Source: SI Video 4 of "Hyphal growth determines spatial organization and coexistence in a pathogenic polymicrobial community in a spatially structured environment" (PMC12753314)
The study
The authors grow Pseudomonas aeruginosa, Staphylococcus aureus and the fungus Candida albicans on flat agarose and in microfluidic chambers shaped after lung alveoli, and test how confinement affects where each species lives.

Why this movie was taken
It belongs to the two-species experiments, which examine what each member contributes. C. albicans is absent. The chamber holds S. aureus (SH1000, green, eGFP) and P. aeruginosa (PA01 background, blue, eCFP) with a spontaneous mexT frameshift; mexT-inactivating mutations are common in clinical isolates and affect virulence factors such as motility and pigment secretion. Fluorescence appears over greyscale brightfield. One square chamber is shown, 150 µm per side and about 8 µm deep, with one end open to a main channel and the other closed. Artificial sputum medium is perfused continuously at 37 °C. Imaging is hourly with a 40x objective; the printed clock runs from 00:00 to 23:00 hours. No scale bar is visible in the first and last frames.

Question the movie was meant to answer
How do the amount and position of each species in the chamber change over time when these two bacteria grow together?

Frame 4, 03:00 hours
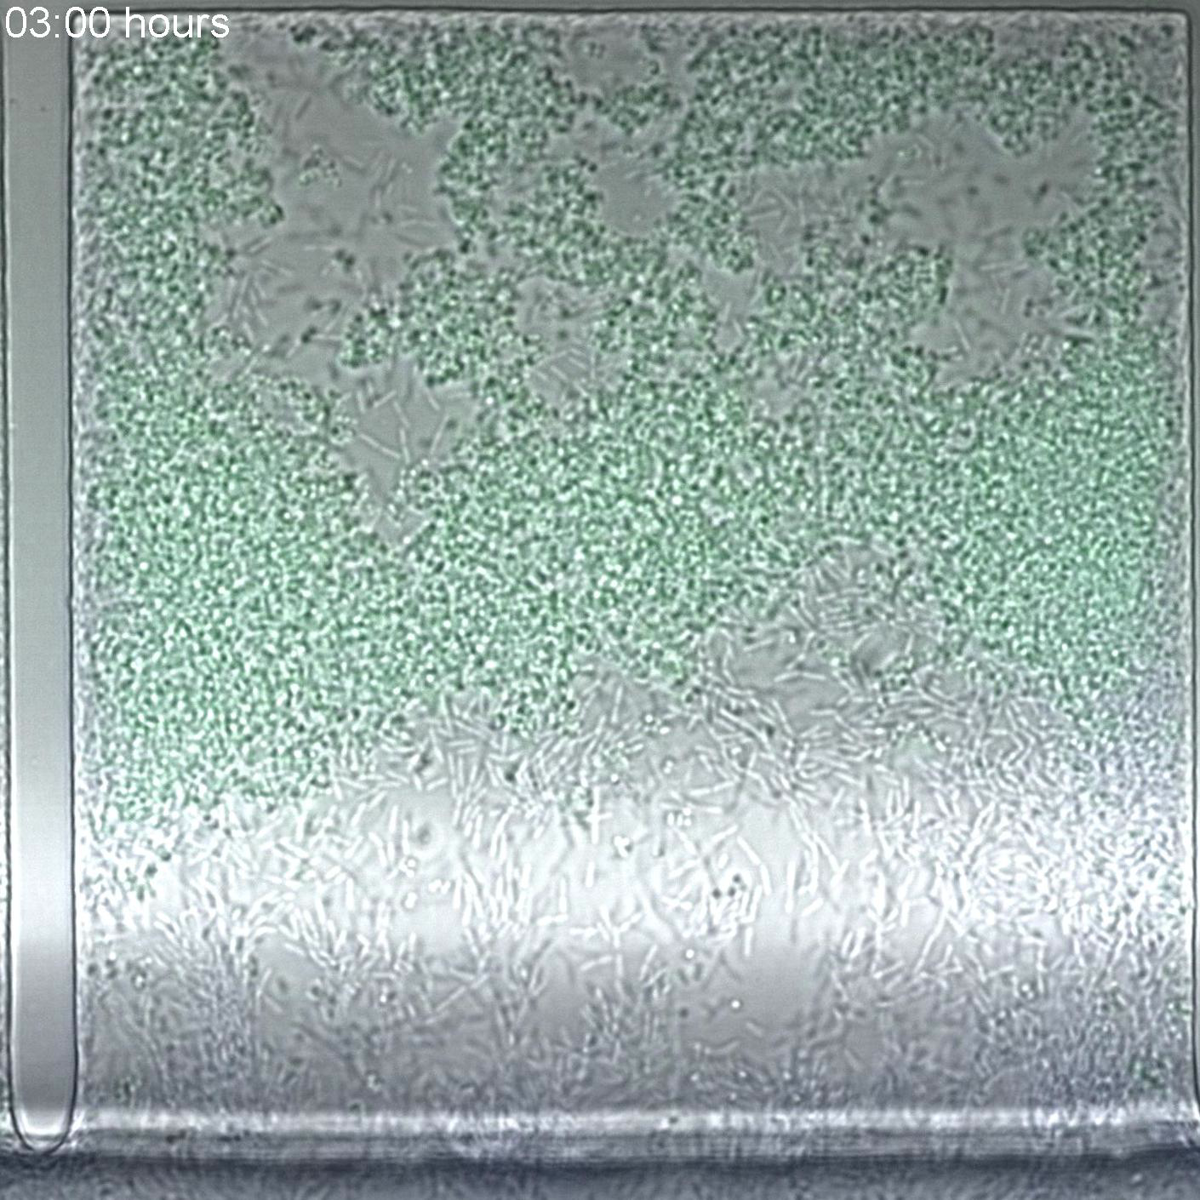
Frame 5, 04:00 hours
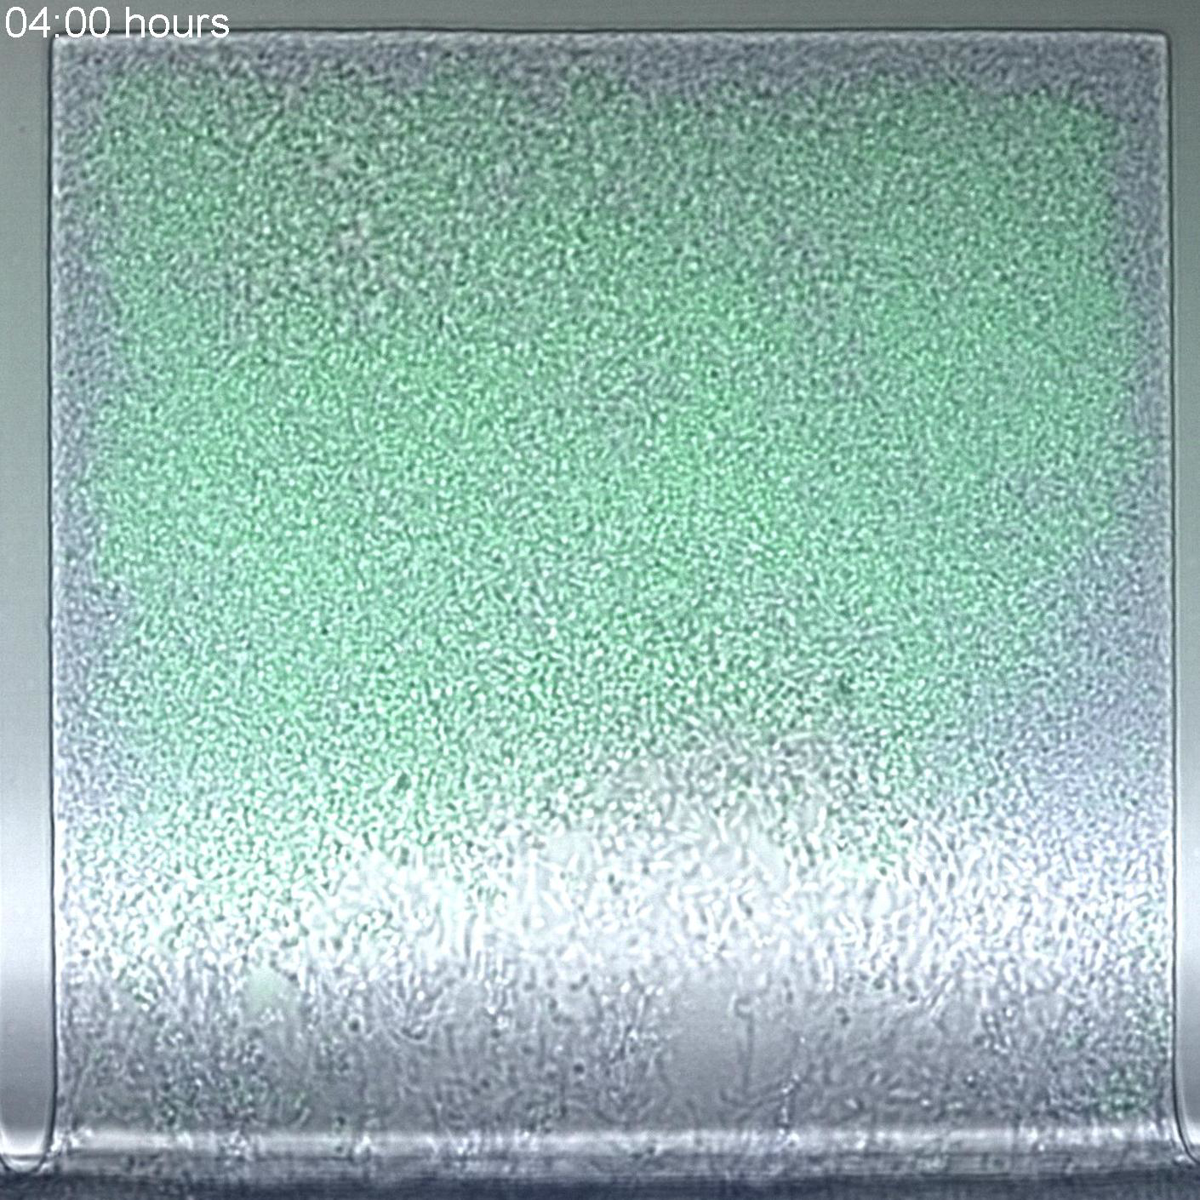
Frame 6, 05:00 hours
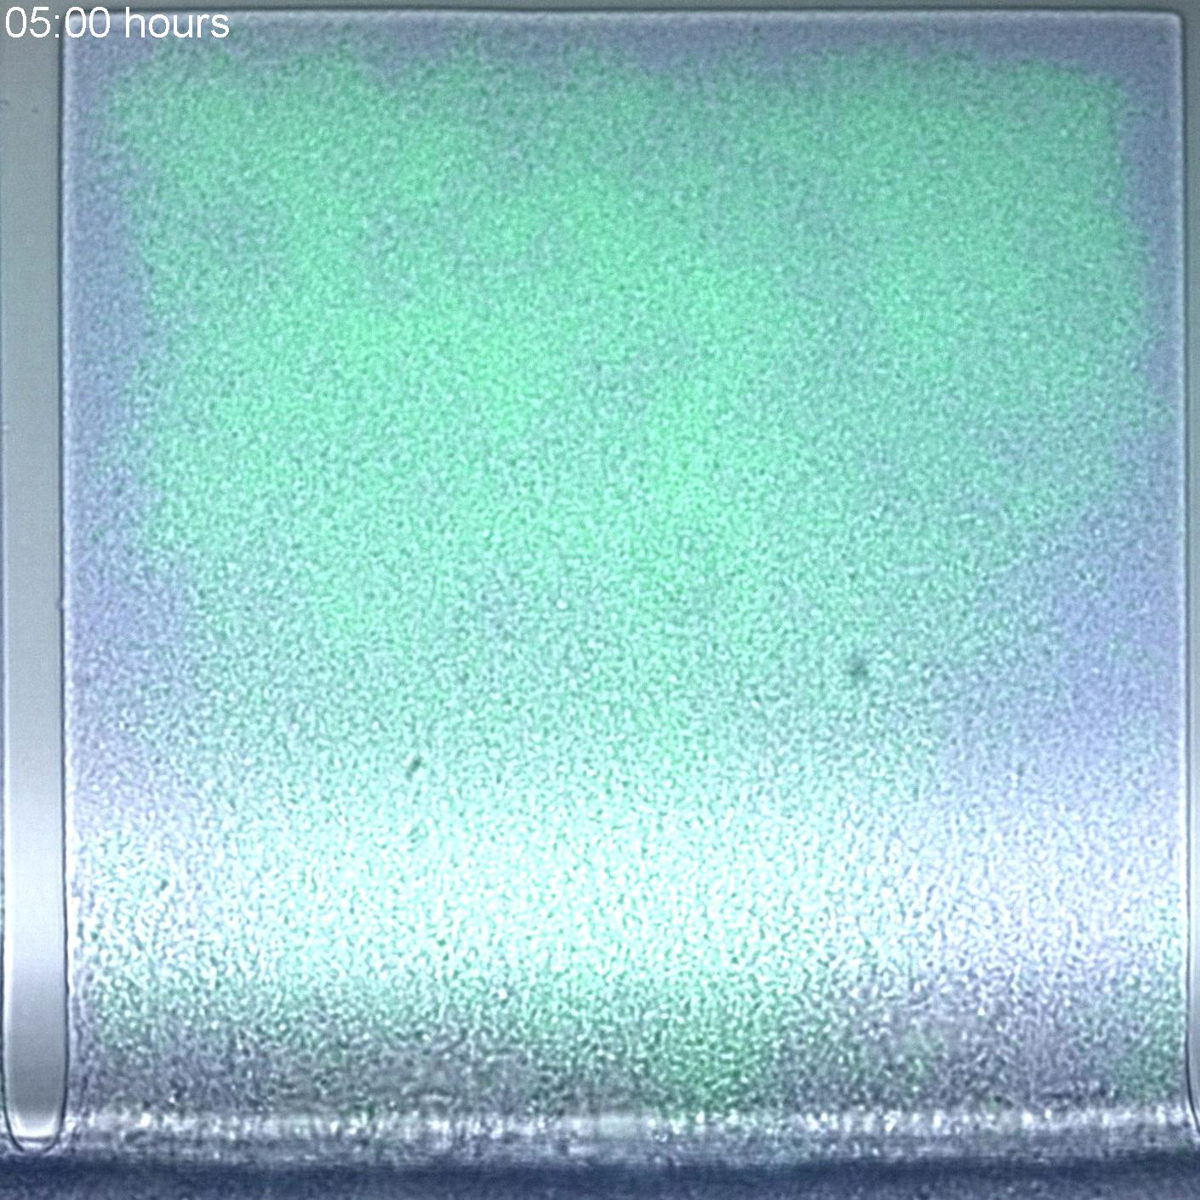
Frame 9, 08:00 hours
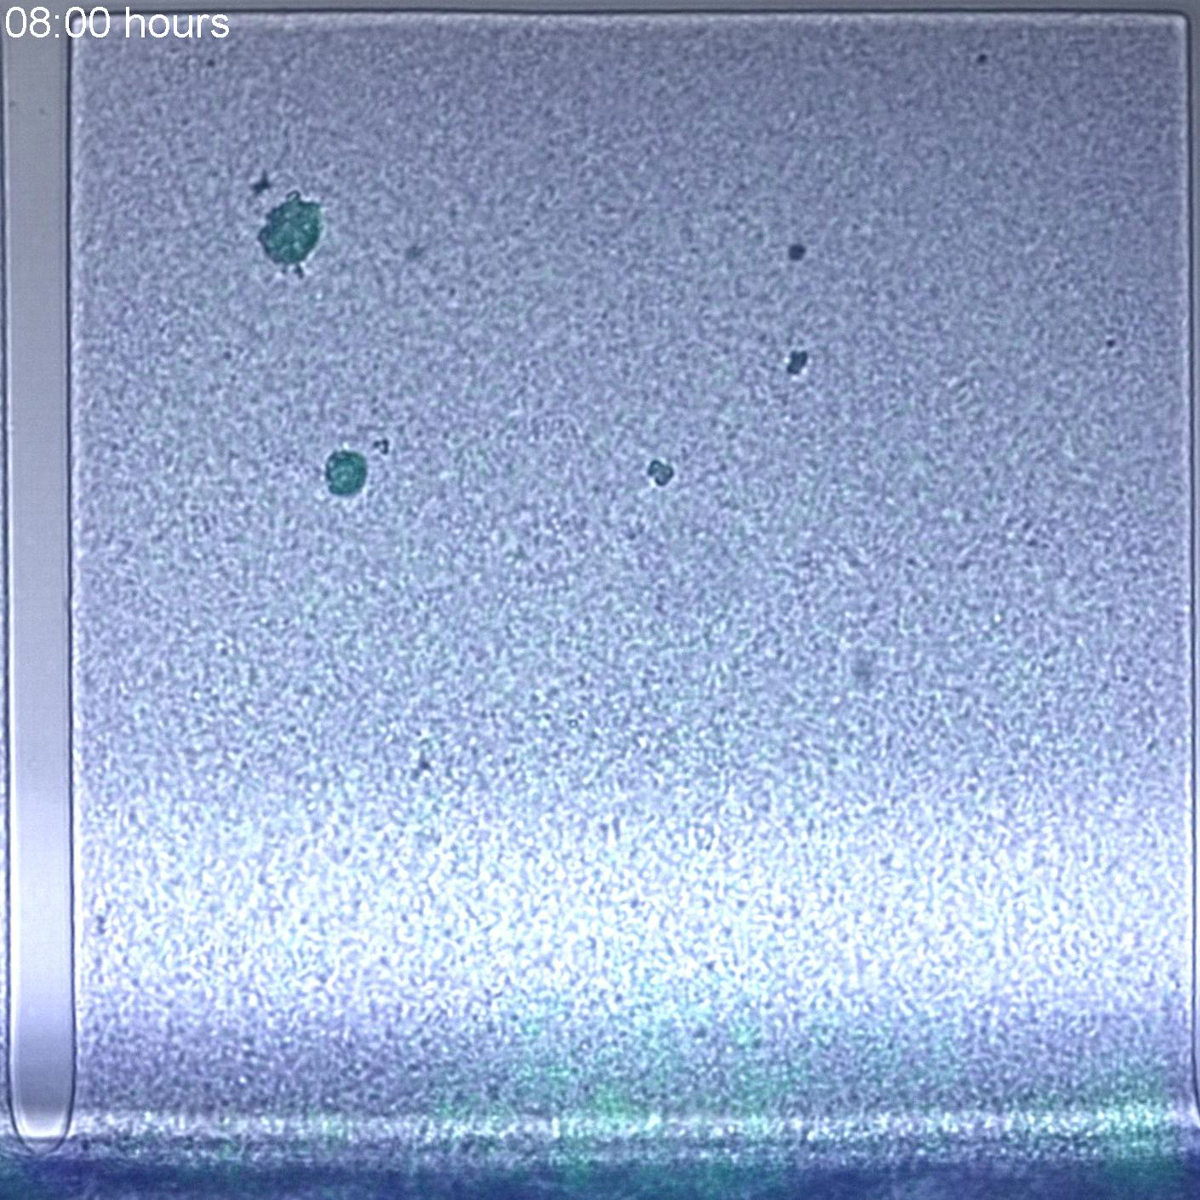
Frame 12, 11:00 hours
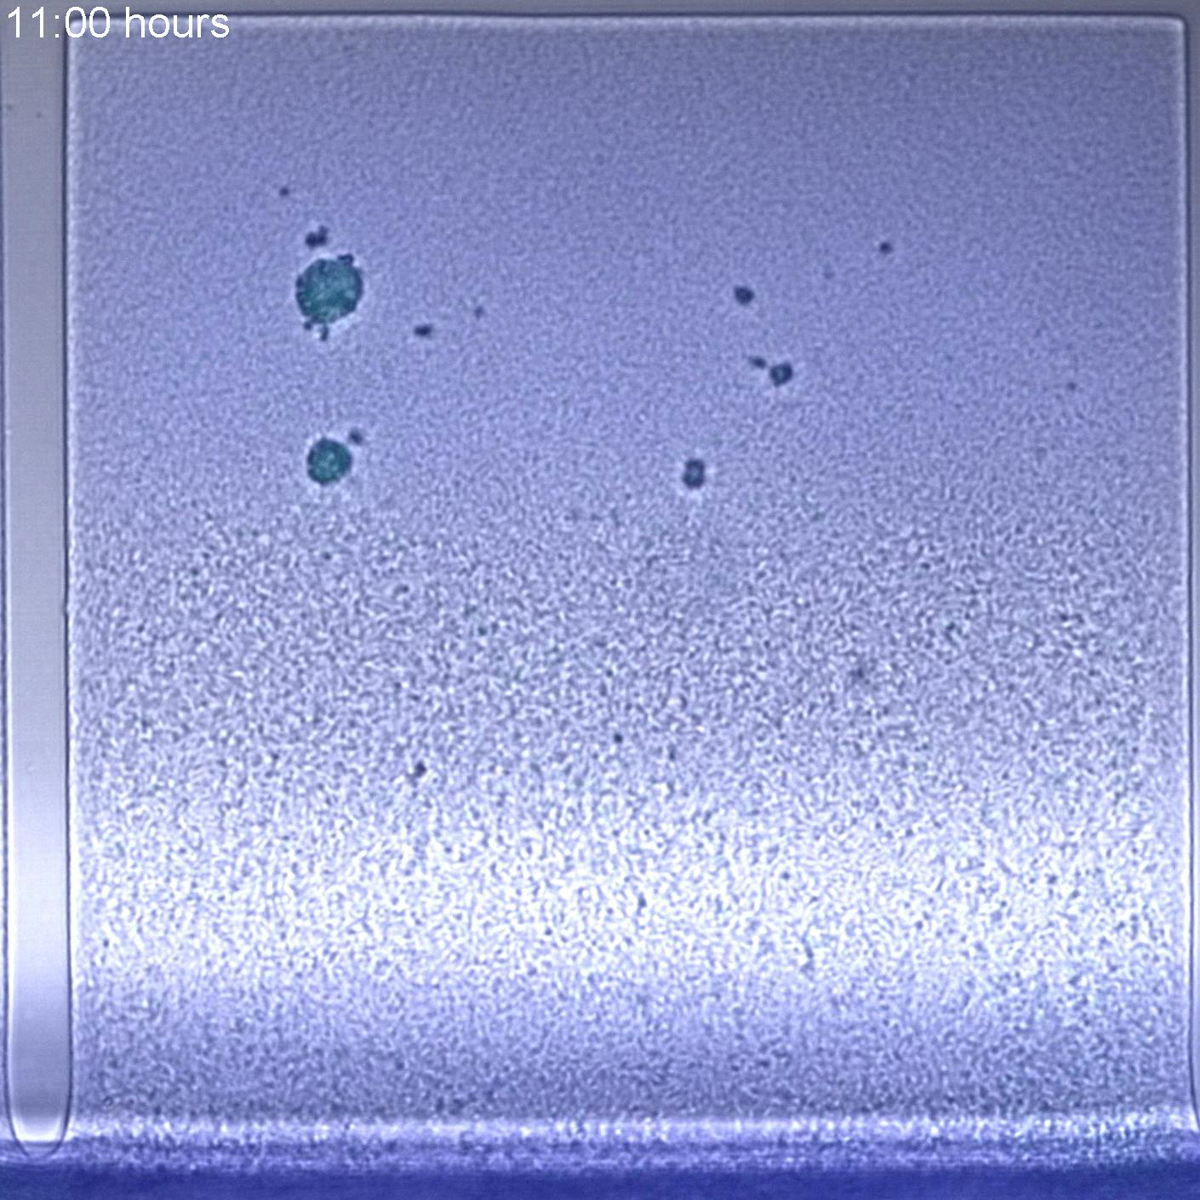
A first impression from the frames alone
S. aureus sheet collapses while embedded clumps move backward, as if the deep population lost volume. Seen: between 6 and 7 h both left-hand clumps moved mouthward. Between 7 and 8 h the sheet lost most of its eGFP, packing coarsened, and both clumps moved back toward the closed end. By eye on the contact sheets, their distances from the closed end fell by similar fractions, about 12% and 14%. Inference: outflow cannot move tracers inward, and a shift roughly proportional to depth is what volume loss spread through the population behind the clumps would give, such as lysis, shrinkage or dispersal. Established: P. aeruginosa can make staphylolytic enzymes and respiratory inhibitors. Collapse about an hour after the coccus signal peaked would suggest a threshold, such as quorum-controlled secretion or oxygen exhaustion. Only two clumps on one side support the proportionality, and hypoxia could also dim eGFP.

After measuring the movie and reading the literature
Staph sheet vanishes; two clumps briefly drift back
In one chamber, as a Staphylococcus sheet disappears from a space invaded by Pseudomonas, two of four trackable particles slip back from the exit for an hour while the other two do not, so the pictures do not show that the deep population shrank evenly.

The first reader saw two dark clumps slip back toward the closed end while a Staphylococcus aureus sheet lost its green signal, and proposed that the deep population had lost volume. The decisive tests (lysis dye, beads, faster imaging, a second mexT-SA chamber) were not available, so any cause remains untested.

The retreat itself is real. Against the chamber walls, the big clump moved from 247 to 221 px deep and the small one from 540 to 462 px between 7 and 8 h: 11% and 14%.

The timing of the collapse needs correcting. Deep-centre green fell from 89 to 34 between 6 and 7 h, then to 13. The larger deep loss therefore happened while both clumps travelled toward the mouth. Nearer mid-chamber the larger fall was at 7-8 h.

Even shrinkage is not supported: only 2 of 4 linkable tracers retreated. A central particle went 47 px sideways and 11 px mouthward; a satellite deeper than the big clump kept its depth. Nothing sizeable lies where contraction would put the central particle, though its identity is likely rather than certain, and at least three particles could not be linked. By contrast, at 11-12 h all six tracers moved out, five by 1.35-1.41 and one by 1.50, so depth-proportional motion is visible when present.

The best account, about even odds, is a looser interval during replacement. Texture coarsened in 8 of 8 boxes, including edges already mainly blue, without clear loss of wall sharpness. Outflow paused at 7-10 h, deep tracers then moved first, and by 11-12 h all were pushed out as a fine-textured Pseudomonas mass filled from the closed end. Several measurements weaken this. The deep texture value was equally high at 6 h. Triangle areas varied from x0.91 to x1.56 at 8-9 h, so the near-constant area at 7-8 h proves little. Local lysis or a flow pulse remains possible, and rod motility is inferred.

The clumps are imperfect tracers: they grew from 36 to 64 px, and dark clumps also occur without S. aureus.

The paper reports removal of S. aureus by the mexT strain and suggests motility plus pushing. Its averaged kymographs plot the early green, a dim band near 8-10 h and later blue, although averaged green partly returns, unlike here. Invasion that loosens and dims S. aureus colonies is known (PMC11389416). What is left is small: a one-hour backward drift and a pause in outflow, in one chamber.

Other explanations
1. Volume loss spread evenly through the deep population (reader's reading), about 15%. For: two clumps retreat 11% and 14% as eGFP falls; gap between big clump and satellite closes from 77 to 47 px. Against: satellite and C do not retreat; the larger deep eGFP loss came the hour before, during outward motion; medium can refill lost volume without drawing clumps back (inference). Uneven local lysis is not excluded and would fit the closing gap.
2. Perfusion or pressure disturbance, about 20%. Stage shift is excluded by wall registration, but a flow pulse between frames could stir and loosen the contents. Untested. The averaged kymograph makes a one-chamber accident less likely for the early fluorescence fall only.
3. eGFP dimming by hypoxia or respiratory inhibition with cocci remaining, about 10% as main cause. For: loss at 7-8 h is not matched by clump outflow. Against: green does not return in this chamber over 15 h and blue fell too. It would not explain the clump motion.
4. Display or focus artefact: below 5% for the clump shift; grey mean stable at 135-138, wall sharpness similar. Fluorescence scaling and clipping limit the quantities.
Clumps as tracers: they grow from 36 to 64 px between 6 and 8 h, so may be precipitates or Pseudomonas aggregates; dark clumps also occur without S. aureus. Against that, the big clump stays greener than its surroundings (44-46 against 7-12 from 8 h on), so enclosed S. aureus is possible. Identity open.

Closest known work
PMC12753314 (opened; source): same S. aureus removal, mechanism proposed as motility plus pushing. I found no tracking of clumps or mention of a reversal.
PMC11389416 (opened in passages), nearest outside work: type IV pili-driven invasion disrupts S. aureus colonies, slightly lowers edge packing and reduces edge fluorescence, attributed to dispersal, lysis or both; LasA is the main lytic factor in supernatant. Same: invasion loosens and dims the S. aureus mass. Differs: colonies, wild type, no confined outflow or tracers. Left as new: only a one-hour backward drift of two clumps and an outflow pause in one chamber.
PMC8092195 and PMC12239573 (search openings only, not opened): altered S. aureus biogeography by a P. aeruginosa antimicrobial; rhamnolipid displacement of Klebsiella.

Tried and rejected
Stage drift as cause of the retreat: rejected by wall and pillar registration. Fixed-dust template matched weakly (0.4-0.65). Gross defocus: not supported by wall width. Uniform contraction: each 7 h particle predicted at 0.87 depth; only the big clump (7 px off), small clump (41 px off) and satellite (30 px off, but not inward) had plausible sizeable partners. Triangle area: kept only as a weak check because ratios spread x0.91-1.56 at 8-9 h. Texture length as a measure of looseness: weak, since the deep value at 6 h equals that at 8 h. Right-hand particles could not be linked across 7-8 h. Search on growth-driven flow and volume loss returned nothing relevant.

